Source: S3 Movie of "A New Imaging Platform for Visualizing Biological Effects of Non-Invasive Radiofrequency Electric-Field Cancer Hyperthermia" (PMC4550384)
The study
The authors fit a portable 13.56 MHz radiofrequency (RF) generator to a Nikon A1R+ laser scanning confocal intravital microscope, and film tumors in living, anaesthetised mice while RF heats the tissue.

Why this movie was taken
It follows a circulating tracer in a mouse exposed to RF. A 4T1 mouse mammary tumor in a nude mouse was exposed surgically under a skin flap. Red is tdTomato in the tumor cells; blue is albumin-Alexa Fluor 647 (about 66 kDa), injected retro-orbitally to contrast the blood vessels and follow any movement of tracer. The caption does not explain the green signal. Single panel, merged channels. RF was applied for about 5 min (the text says 4.5 min) and was to be switched off if the tumor reached 41°C. The movie was edited to reduce jitter from breathing. No clock or scale bar is visible in the frames supplied; frame interval and scale are not given for this movie.

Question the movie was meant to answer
Does the distribution of the albumin tracer in and around the tumor change during RF exposure, and if so where and when?

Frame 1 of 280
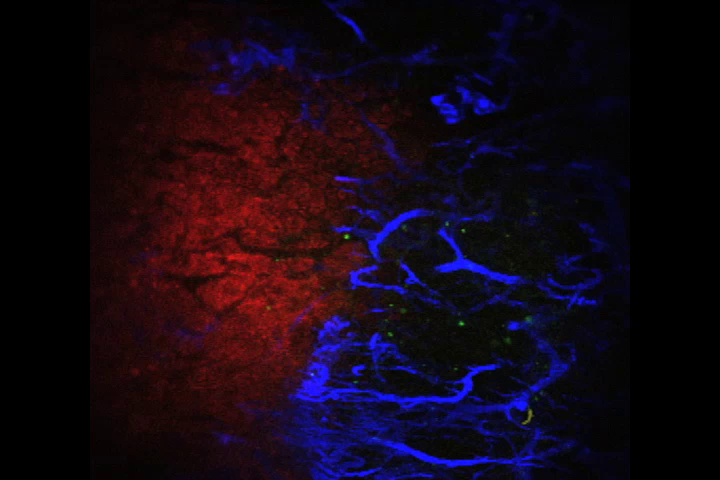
A 4T1 mammary tumor is living off the host's circulation here: tdTomato marks a dense mass of cancer cells, and albumin-Alexa 647 in the plasma outlines the vessels that carry tracer. Albumin of about 66 kDa crosses normal continuous endothelium slowly, whereas tumor vessels are typically leaky and unevenly perfused, and high interstitial pressure and poor lymphatic drainage oppose deep penetration. RF heating could dilate vessels, raise flow or loosen endothelial junctions; strong heating could instead slow or stop flow. The experiment asks whether any of this redistributes albumin.

At the start, the tracer is mostly confined to vessels at the tumor margin and in adjacent host tissue, where bent, looping and abruptly ending segments suggest irregular vessels, although some ends simply leave the optical plane. The tumor interior holds little albumin beyond a few faint segments. Branching clefts within it lack both tdTomato and albumin; they may be stromal seams or vessels not receiving tracer, and are places to watch. A diffuse albumin haze along the lower margin could be tracer already leaked or out-of-focus vessels, so later gains must be judged against it. The scattered green spots are unidentified; host cells or autofluorescence are possible. A single frame cannot show flow or whether RF is on.

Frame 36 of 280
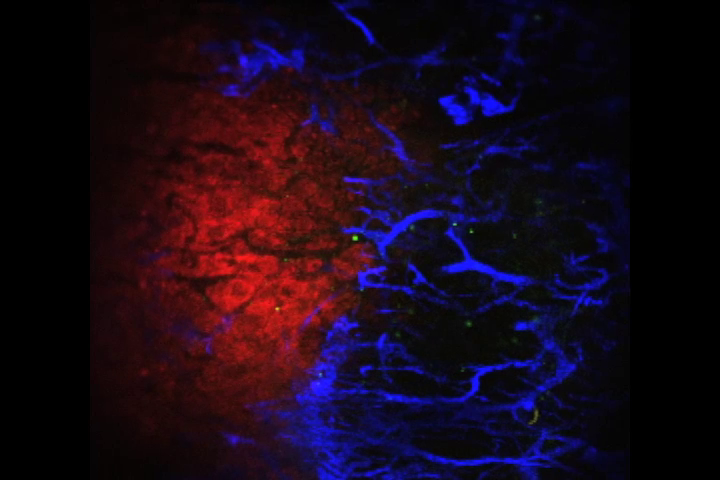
The albumin tracer is still held mainly inside the vessels, and the tissue itself appears to be shifting gradually through the optical plane. The tumor's tdTomato signal rises steadily and individual cell outlines become clearer. New fluorescent protein would normally take hours to accumulate, and warming tends to dim such proteins, so cancer cells coming into better focus is the likelier cause.

The vessels fit this reading: segments along the upper margin and within the tumor edge sharpen, while the long vessel at the lower margin breaks up and dims along part of its length. The whole network also moves slightly sideways. Swelling, thermal expansion or a change in muscle tone or posture could move the tissue, but these are guesses.

The albumin haze beside that lower vessel looks broader near the tumor corner, yet the vessel blurs at the same time, so leakage cannot be claimed. The clefts inside the tumor stay mostly dark. The exception is the foot of a V-shaped cleft deeper in the mass, where a faint vessel meets it and albumin begins to strengthen. Its two arms remain essentially unfilled.

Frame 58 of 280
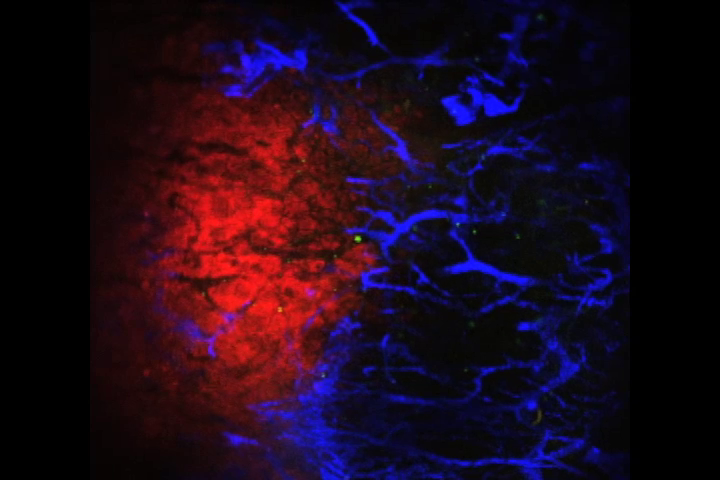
Albumin now shows more clearly in vessels inside the tumor, but it still follows their walls rather than spreading among the cancer cells. A branched segment in the lower, deeper part of the mass strengthens gradually and becomes continuous. From it, albumin climbs into one arm of the V-shaped cleft, which was dark before, and a small albumin-positive spot appears near the tumor edge. Part of this gain comes while a ring-shaped cancer cell beside the cleft is still recognizable, so new filling of that vessel is a real possibility. Slow arrival of tracer or opened flow could both do it.

Tissue movement also contributes. tdTomato keeps brightening, the left part of the central cleft becomes less distinct among tumor cells, and the long vessel beyond the lower margin thins and fades. Such opposite changes fit continued movement through the optical plane, so the two causes cannot yet be separated.

The haze at the lower tumor corner partly resolves into fine strands as its dense patch dims. Some of it was therefore probably a mesh of small, out-of-focus vessels, which weakens the leakage reading. The V-shaped cleft's other arm and the large central clefts still receive little albumin.

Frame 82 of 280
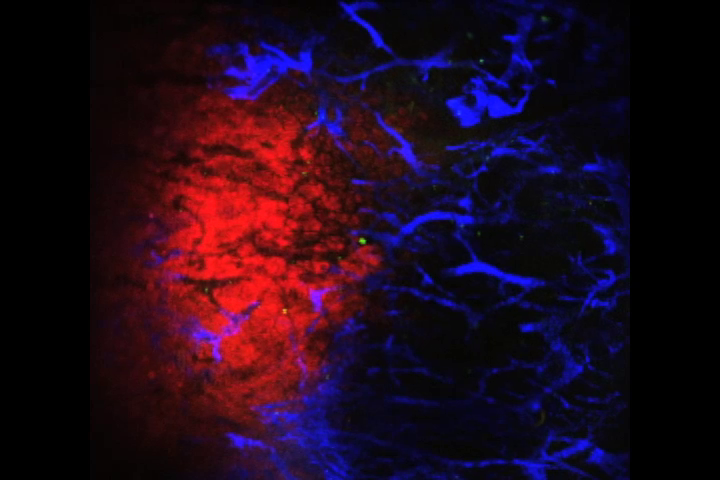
The tumor and its vessels keep moving through the optical plane, and albumin still stays in vessel-shaped tracks. The small albumin spot noted near the tumor edge widens step by step into a short branched segment with a thin tail, so it was probably the tip of a vessel rather than a point of leakage. The branched vessel deeper in the mass also becomes more sharply defined, and its albumin reaches farther along one arm of the V-shaped cleft.

Just outside the tumor, the hook-shaped vessel fades into a faint blur, and the neighbouring branched vessel loses its lower limb. Stopped flow alone should leave albumin trapped in the lumen; collapse could expel it, but the blur and the simultaneous gain inside the tumor favour a focus change. Vessels along the upper margin change little, so the tissue is probably tilting or deforming unevenly.

Cancer cells near the edge stand out as rounded bodies separated by dark gaps. Those gaps and the large central clefts gain no clear albumin, and the lower-corner haze thins further into strands, so leakage remains unsupported.

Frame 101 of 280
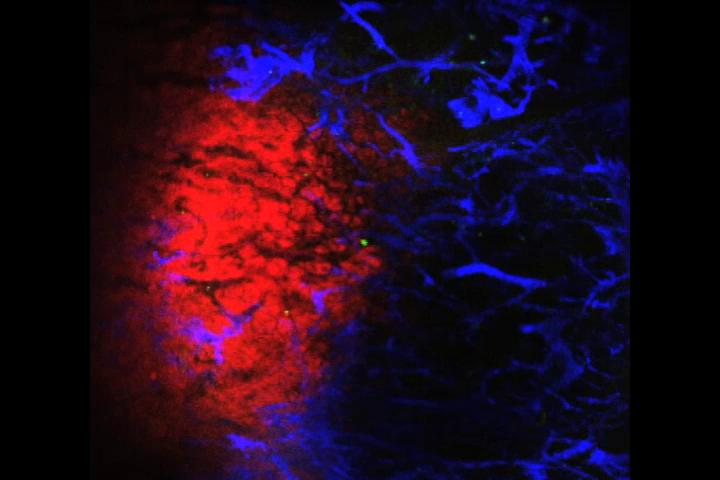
Albumin now appears in parts of the tumor that looked empty, mainly as short tracks. Along the far side of the mass, faint patches strengthen into branched segments with a soft halo. Late in the interval, a weak streak emerges among the rounded cancer cells near the host-facing edge, so the earlier statement that these gaps gain no albumin no longer holds everywhere. A narrow vessel coming into focus is the likeliest source; newly opened flow or slight local leakage is possible, but the streak does not visibly spread. The large central clefts stay mostly dark.

Just outside the tumor, the arched vessel loses most of its signal, while the forked vessel beside it keeps a bright trunk but loses fine branches. Farther into host tissue, another curved segment becomes clearer. Such neighbouring gains and losses, with tdTomato still brightening, favour continued uneven tissue movement, although local constriction of the arched vessel cannot be excluded. The lower-corner haze dims further, giving no sign of accumulating tracer.

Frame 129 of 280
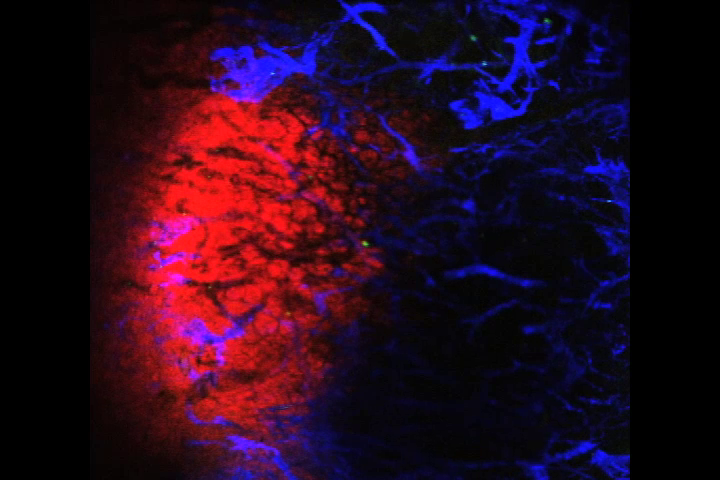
Albumin shows up along more of the tumor's vessel network, still as tracks rather than as a spreading cloud. The weak streak among the rounded cancer cells lengthens into a thin diagonal line reaching the host-facing edge, so it was most likely a narrow vessel and not local leakage. Patches along the far side brighten gradually, and a curved vessel near the lower end goes from barely visible to distinct late in the interval. Reopened flow could fill such a branch quickly, but cancer-cell outlines along the upper edge sharpen at the same time, which favors a faster step of tissue movement through focus.

Outside the tumor, the forked vessel dims and thins while a fainter segment beside it emerges, and the lower-corner haze fades further. Constriction might contribute to the dimming, but cannot be separated from displacement. One arm of the V-shaped cleft in the deeper mass is lined up with an albumin-filled branch, so that cleft is probably a vascular or perivascular path; its other arm stays mostly dark.

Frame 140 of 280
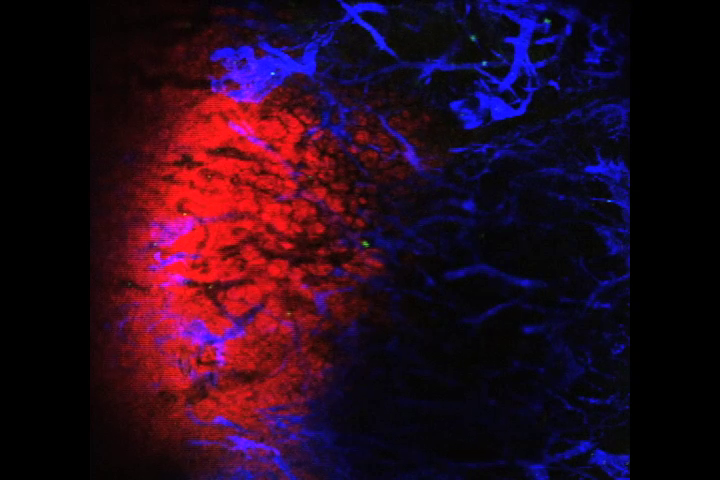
Albumin is becoming visible along a longer stretch of one tumor vessel, while still showing no spread into the surrounding cancer cells. The thin diagonal vessel among them strengthens step by step at its upper end, extends toward the upper tumor margin and gains a small fork there. Its narrow, branching course supports the earlier vessel reading. Tracer entering a newly perfused branch could produce this, but so could a sloping vessel rising into the optical plane.

At the lower end, the curved vessel that had just become distinct loses part of its bend, while a short neighbouring segment and fine strands at the lower tumor corner brighten. That corner had been fading, so its signal does not build up steadily as sustained leakage would; vessels moving through focus fit better. A faint host vessel beside the tumor also becomes more continuous. The brief mid-interval blurring of both tumor cells and vessels recovers, and was probably motion. The dark arm of the V-shaped cleft still receives no clear albumin.

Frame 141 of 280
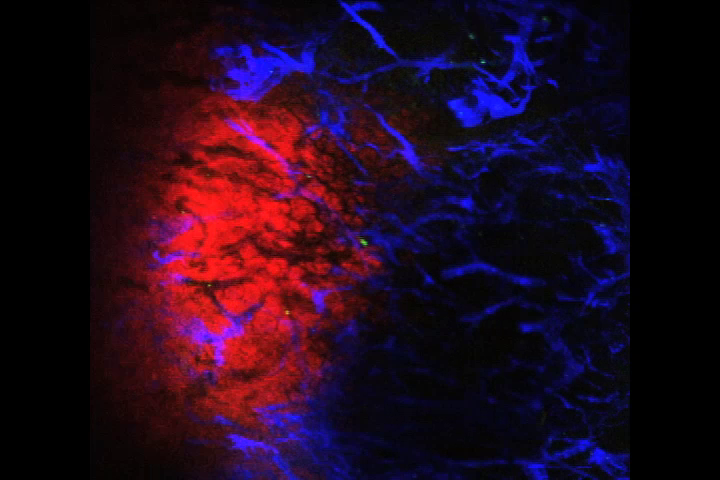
The tumor and host tissue jump to a slightly different optical plane within a single frame, and albumin stays inside vessels. The diagonal tumor vessel abruptly becomes one continuous tube from its upper fork, past a side branch, to the host-facing edge, while fine host vessels beyond it sharpen.

At the same moment tdTomato drops by about an eighth, most clearly along the far side of the mass together with the albumin patches there, and host vessels along the upper margin narrow and lose fine branches. Neither vasodilation nor leakage would dim the cancer cells too, so a tilt or depth shift is likelier. The small sideways step runs against the earlier drift, and the cancer-cell pattern resembles that of about 35 frames earlier more than the previous frame, so the tumor has partly moved back. A breath, a muscle twitch or a cut made in editing could cause it.

The diagonal vessel was only a short streak at that earlier time, so a simple return does not explain its full outline; a different tilt or filling since then could. No albumin halo forms around it, and the upper part of the V-shaped cleft's dark arm stays unfilled. Gains or losses measured across this step would not be reliable evidence of an RF effect.

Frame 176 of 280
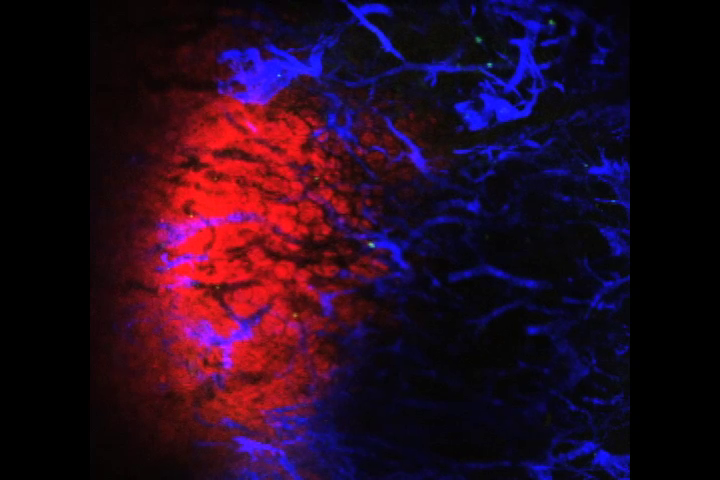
The tumor continues to shift through the optical plane, so albumin appears in one vessel as it disappears from another. The upper part of the diagonal tumor vessel fades within the first third of the interval, leaving a short stub near the upper margin. Flow arrest alone should have trapped tracer there. Collapse could expel it, but cancer cells now occupy much of the path with no obvious empty channel, so the vessel has more likely left the plane.

Where it meets the host-facing edge, a short segment thickens and brightens over several steps. Across the tumor, far-side patches gradually join into a long branched track. Local dilation or better filling is possible, but sharpening cancer-cell outlines favor focus. The track stays narrow, with no clear albumin spread.

The green spot beside the edge vessel moves with the tissue, so it is probably a resident or lodged object rather than a freely circulating cell.

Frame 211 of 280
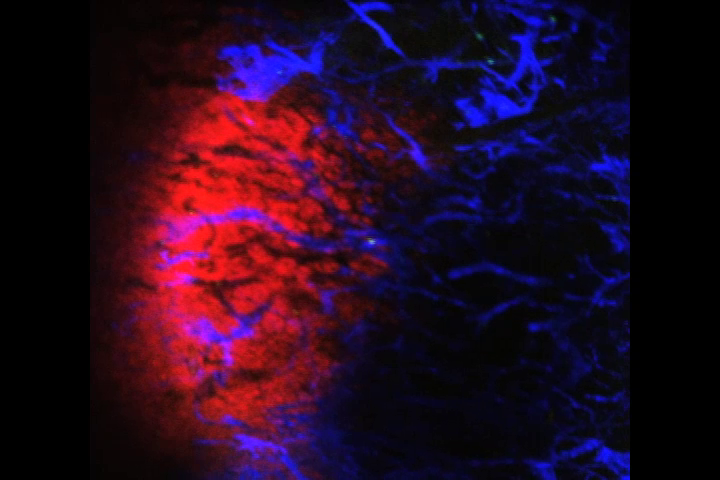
Albumin now marks one long vessel crossing the tumor, from the far-side track through the cancer cells to the host-facing edge. The connection is faint at first, then becomes nearly continuous in a fast step midway and persists. It runs along the upper side of the central cleft, so this part of the cleft is probably vascular or perivascular; the rest, and the upper part of the V-shaped cleft's darker arm, stay unfilled.

Reopened flow could fill a branch this quickly, but the thick edge segment fades out just beforehand. In the host vessel beyond it, the brightest stretch then shifts progressively away from the tumor before dimming, as expected if a sloping vessel crosses the optical plane; a passing tracer bolus is less likely. Tissue displacement therefore remains the better explanation, though rerouted flow cannot be excluded.

The green object persists as that edge segment vanishes, so it is probably not lodged inside it. Albumin looks slightly hazy around the far-side end, but shows no progressive spread.

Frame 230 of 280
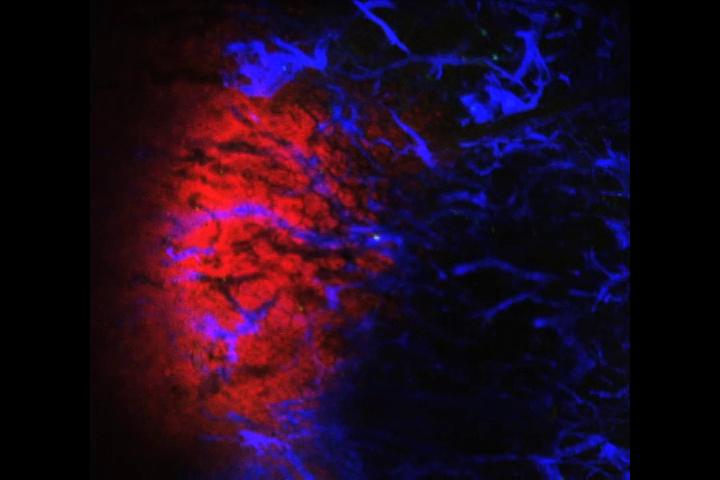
Albumin keeps marking the long vessel across the tumor, so that route is stable over this interval and the tracer is still vascular. The soft albumin haze around its far-side end does not grow. It fades, mostly late in the interval, while the tdTomato of the cancer cells beside it dims as well. Leaked albumin should persist or spread, so the parallel loss suggests that this side is leaving the optical plane. Warming or bleaching could dim tdTomato, but the loss is uneven, and the rounded cells nearer the host keep clear outlines.

At the host-facing edge, the vessel gradually resolves into brighter, closely spaced strands around the green object. That reopens the possibility that the object sits in or against a vessel, which I had thought unlikely. Just beyond, one of two arched host vessels fades while its neighbor shortens and thickens. Local changes in flow or diameter are possible, but continued tilting explains all of this more simply. Albumin strengthens at the foot of the V-shaped cleft and in the lower part of its darker arm, while the arm's upper part stays unfilled.

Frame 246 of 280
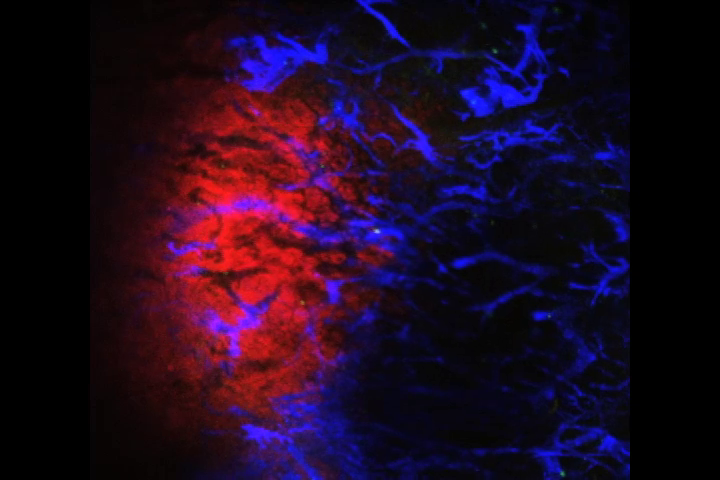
Albumin outlines more small vessels where the tumor meets host tissue, yet still as narrow tracks rather than a cloud. Just outside the tumor, a faint curved vessel becomes nearly continuous over several steps, and fine strands around the edge vessel sharpen. Late in the interval, a small branched segment appears among the rounded cancer cells. RF warming could recruit such branches by dilating feeding vessels, but tdTomato dims in the upper tumor as the late branch appears, so a changing optical plane also has to be considered. Brief streaking of the tissue midway also shows that it was moving.

The signal at the lower tumor corner strengthens again after its earlier fading, mostly as fine strands with some haze; slight leakage is possible, but a capillary mesh returning to focus explains it better. Albumin strengthens along the lower and middle parts of the V-shaped cleft's darker arm, in line with the filled vessel at its foot, so that arm is probably a vascular path too. Its upper part, where the cleft widens, and the large central clefts stay mostly dark.

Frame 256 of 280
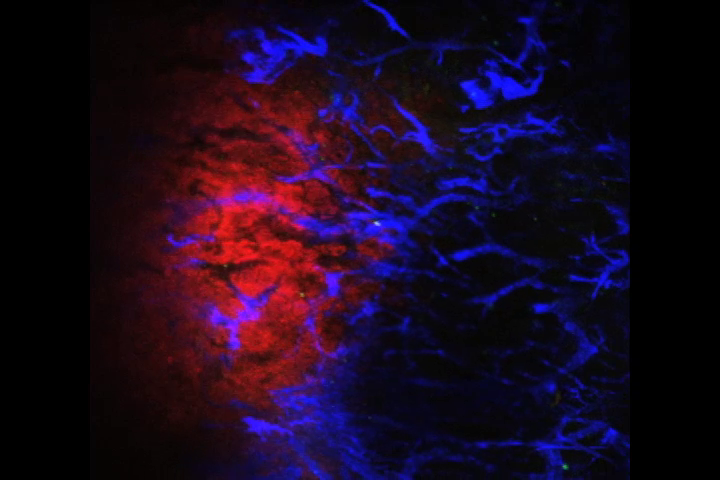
Albumin fills more continuous vessel paths across the tumor–host border, but it remains in narrow tracks. The branched segment among the rounded cancer cells gains a longer, thin side limb within the first half of the interval, and a slanting segment below it becomes distinct. Just outside, the curved host vessel brightens step by step and now appears to join the vessels around the green object. It probably connects with the long tumor vessel, although overlapping vessels could look the same. Dilation or better filling could contribute.

At the end, however, tdTomato drops quickly across much of the tumor, while albumin weakens in the large vessels along the upper margin and the whole tissue shifts slightly. Heat could dim tdTomato, but the simultaneous shift makes a changed optical plane likelier. Two brief bouts of streaking recover at once and may be breaths. No albumin halo grows around the newly clear vessels, and the dark arm of the V-shaped cleft shows no convincing further filling.

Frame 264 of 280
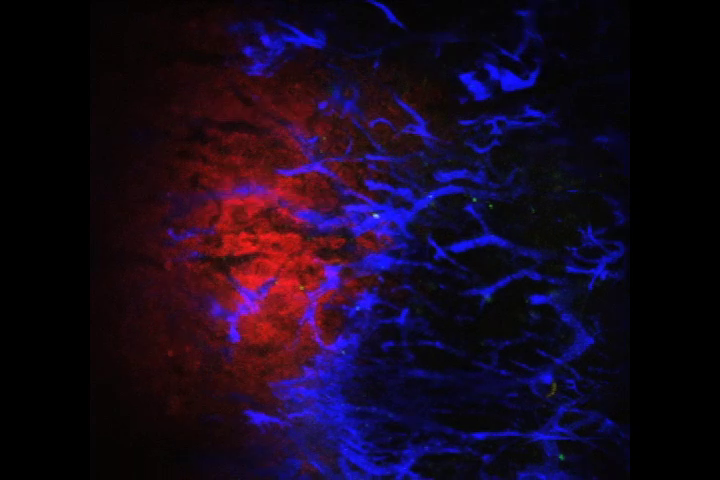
Albumin is gaining most where the tumor meets host tissue, still largely inside vessels. The arched host vessel becomes a stronger continuous tube into the network around the green object, and a side branch now clearly meets the vessel below it. The curved vessel at the tumor's lower edge also fills out.

Much of this builds gradually, but the last step is abrupt: the tissue shifts, tdTomato dims, and upper-margin vessels thin or vanish while border vessels stay strong. The tissue is moving back toward a plane seen early on. The arched vessel is about as bright as at the start, and a crescent-shaped object that had faded by about frame 60 is visible again. In the tumor, the cancer-cell pattern resembles that of about frames 40–60. Yet the branched vessel, the long vessel and the V-shaped cleft now hold far more albumin than at that matching plane. Refocusing alone does not easily explain that, so these tumor vessels have probably filled.

The lower corner brightens as strands and a denser haze reaching the curved vessel, but similar strands were there at the start, so this is mostly re-exposed structure. Nearby green specks in host tissue hold their places and are probably stationary; a faint speck newly seen in the arched vessel could be a passing cell. The V-shaped cleft's darker arm shows no further gain.

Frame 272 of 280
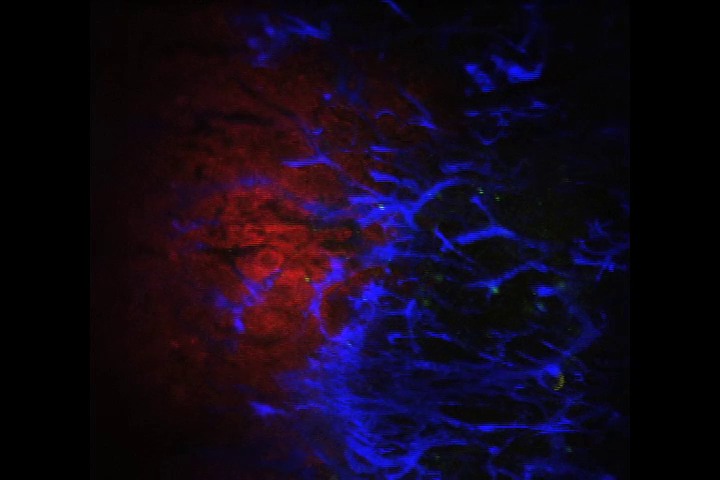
Albumin at the tumor's lower corner now extends farther into the neighbouring host tissue, as the haze broadens into fine, roughly parallel strands with dark elongated gaps between them. This could suggest leaked tracer following fibers in muscle or connective tissue. But the same fan of strands was present in the first frames, and it is no brighter now, so the tissue is mostly showing a structure it showed before. Some of those strands may have held interstitial albumin all along.

Tissue movement continues. tdTomato falls by almost a third over several steps, the last with a joint shift and streaking of tumor and vessels, and large vessels near the upper margin fade too. A ring-like cell outline emerges beside the V-shaped cleft, just where one was visible in the early frames, and green specks appear or sharpen in host tissue. Heat or bleaching could contribute, since these cancer cells are dimmer than at the matching early plane.

Within the tumor, albumin still follows narrow vessels, including the curved one bordering a darker tumor lobule. Both arms of the V-shaped cleft carry albumin that was nearly absent there when the same ring-shaped cell was in view before. That favors real filling of a vascular path over a focus change, with no clear spread among cancer cells.

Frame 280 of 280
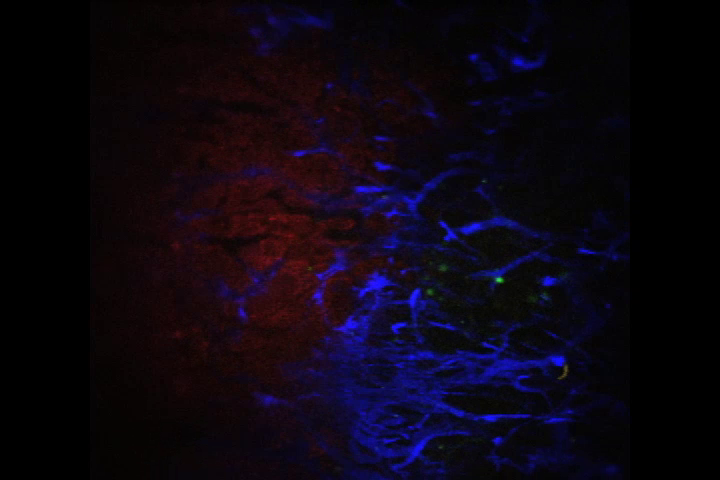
By the end, albumin lies mostly in the host tissue beside the tumor's lower corner, while the tumor darkens. The dense patch at that corner thins, and the signal farther into host tissue resolves into a fan of fine strands around dark elongated gaps. The fan reproduces, displaced sideways and upward, the one seen at the very start, at about the same brightness. It is therefore re-exposed tissue structure, and the broadening is not evidence of outward spread.

tdTomato falls step by step, mostly in the second half, and the ring-like cell outline weakens. Albumin weakens in the long tumor vessel and upper-margin vessels, and the arched host vessel also loses about half its signal, while some green spots in host tissue brighten. Movement out of plane accounts for part of this. The cell and cleft pattern in the deeper tumor still matches the earliest frames although it is much dimmer, so bleaching, heat or lost light may add to it.

The V-shaped cleft still holds more albumin than in those early frames, despite the overall dimming. Overall, albumin probably entered some tumor and border vessels during the movie, but no penetration among cancer cells is demonstrated. Without an RF time mark or unheated control, the filling cannot be credited to heating.

